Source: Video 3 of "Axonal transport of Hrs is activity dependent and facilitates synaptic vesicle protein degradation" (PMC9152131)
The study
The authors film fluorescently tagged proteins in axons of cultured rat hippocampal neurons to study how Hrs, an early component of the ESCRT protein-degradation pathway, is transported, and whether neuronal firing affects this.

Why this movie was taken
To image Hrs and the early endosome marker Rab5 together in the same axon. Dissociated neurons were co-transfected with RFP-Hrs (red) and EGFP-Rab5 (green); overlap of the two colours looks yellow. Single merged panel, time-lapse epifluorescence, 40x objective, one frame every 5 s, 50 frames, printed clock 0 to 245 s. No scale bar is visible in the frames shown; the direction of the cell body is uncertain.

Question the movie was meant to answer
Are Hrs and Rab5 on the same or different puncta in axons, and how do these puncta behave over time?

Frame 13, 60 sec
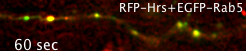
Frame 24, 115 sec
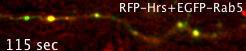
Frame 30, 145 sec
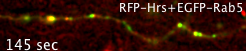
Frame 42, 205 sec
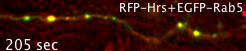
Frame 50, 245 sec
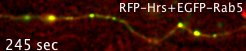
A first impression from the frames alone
Three carriers shift in sequence, then overshoot and recoil together as if mechanically linked. Seen: the limb carrier creeps backward first (by about 125 s) and jumps by 140 s. The faint vesicle has moved by 140 s, and the brighter carrier still holds at 140 s and moves at 145 to 150 s. Onset therefore seems to pass along the axon toward the double-positive endosome. The faint vesicle and brighter carrier move by similar amounts and nearly keep their spacing. All three then appear to relax slightly backward (limb carrier after 140 s, the other two after 150 s), while the double-positive and bend endosomes stay put. The notes describe the shared step but not the ordered onset or the recoil. Inference: a strained shared element such as a sliding microtubule segment, ER tubule or passing unlabelled organelle could drag all three and relax. Independent motors with chance timing remain possible. The apparent overshoot depends partly on a blurred frame at 150 s and a streaked limb carrier at 140 s.

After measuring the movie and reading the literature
Neighbouring axonal endosomes step in turn, not linked
Three neighbouring vesicles in one nerve fibre step the same way one after another within about 20 seconds, but only two of them swing back, and not at the same time, so one mechanical link pulling all three is not supported.

Tests first. A mechanical link needs labelled microtubules, ER or mitochondria and faster frames; none exists here. The tests that could be run came out against a link between all three carriers, and left a link between two of them open.

The first reader proposed that three axonal endosomes shifted in sequence, then overshot and recoiled together. I straightened the axon and fitted each carrier in every frame. The sequence is real for 3 of 3 carriers in this one event: the limb carrier starts left at 125 s, the faint vesicle at 135 to 140 s, the bright Hrs/Rab5 carrier at 145 s. Parked endosomes and the red shaft profile stay put, and the same measure recovers planted shifts, so drift or shaft movement is excluded.

The joint recoil is not real. Only the faint vesicle clearly overshoots, by 2.4 px. The limb carrier returns by up to 3.9 px, but from a streaked, double-peaked frame. The bright carrier lands and stays. The limb carrier is moving back in both intervals in which the other two still advance, and its spacing to the faint vesicle changes by up to 10 px. In the same frame a fourth carrier appears on the right, with a satellite docking on the right side of a parked endosome, so motion went both ways. In 7 to 8 of the limb carrier's 9 large steps its partners are still.

Some results speak for coordination. The bright and faint carriers correlate (r = 0.70, p = 0.03), and neighbours in this movie co-step more than random shifts predict (11 against 3.0, p = 0.01). Both include the event that was picked, and the pair correlation falls to -0.08 without it and the last frame. The exact order arises in 4.2% of random shifts. It repeats in 0 of 3 other movies, but a planted pair was detectable in only 1 of these 3.

The best-supported account, inferred, is independent motor-driven stop-and-go motion with near-coincident runs. Reversal soon after a run is common: 19 of 48 runs in the other movies. The nearest paper is the source itself: its Fig 3G control kymograph plots these tracks, scored per punctum without analysing coupling. Bidirectional axonal Rab5 motion, pauses and reversals at fixed sites for other vesicles and reversals from opposing motors alone are known. Cargo riding on moving microtubules remains a hypothesis. What is left is one ordered onset of borderline significance, and an untested brief coupling of one pair.

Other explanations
1. One rigid or elastic element dragging all three (about 5%). For: ordered same-direction onset. Against: out-of-phase return, spacing changes up to 10 px, A does not recoil, simultaneous rightward event.
2. Brief coupling of A and B only, by a sliding microtubule or passing unlabelled organelle (about 18%). For: r = 0.70, similar shifts (9.7 and 7.5 px), 3 of 4 A steps shared with B, co-stepping excess in this movie. Against: B starts one to two frames earlier, B overshoots and A does not, B moves 7 px right at f7 to f13 with A still, correlation vanishes outside the event and last frame. Needs labelled microtubules, ER or mitochondria; cannot be run.
3. Shared local trigger releasing motors (about 10%). For: several carriers including a fourth move within 20 s; co-stepping excess. Against: directions differ; no trigger is visible; no calcium or firing signal was recorded.
4. Drift, axon bending or refocus (about 2%). The focus cycle does shift the 28 and 50 px endosomes together (r = 0.96), but parked endosomes and the red profile do not move with the carriers. Blur does contribute to C's apparent recoil.

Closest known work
Nearest: PMC9152131 (source, Fig 3G opened): the same tracks plotted; coupling not analysed.
PMC10662051 (opened, passages): purified dynein plus kinesin-3 on vesicles gives runs, pauses and reversals without regulators. Same kind of motion; in vitro, no neighbour relation.
PMC6385319 (opened, passages): Rab5 endosomes in hippocampal axons move bidirectionally; warns that 0.2 fps limits tracking. Same cargo and cell type; no coupling in the passages read.
PMC7873188 (opened, passages): vesicles in C. elegans axons pause and sometimes reverse at microtubule ends. Similar to reuse of the 107 and 115 px sites; other cargo, microtubules unlabelled here.
PMC13015778 (opened, passages): hypothesis of cargo moving with moving microtubules, mainly nuclei; not shown for axonal endosomes there.
PMC4674899 (search opening only): artificial elastic tether on axonal endosomes.
Left as new: only a single ordered three-carrier onset of borderline significance.

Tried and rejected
Drift, sideways axon movement and refocus were checked, with planted shifts recovered. I first suspected that the co-stepping excess in the main movie came from focus jitter of the 28 and 50 px endosomes; that is wrong, since it remains without them (11 against 3.0, p = 0.01). I keep it as evidence against full independence, limited because it includes the event that was picked. C's integrated signal at f29 is not lost (426 against 368 and 484), so the streak is probably C in motion but may be more than one particle. Tests that cannot be run: labelled microtubules, ER, mitochondria or calcium; faster frames.

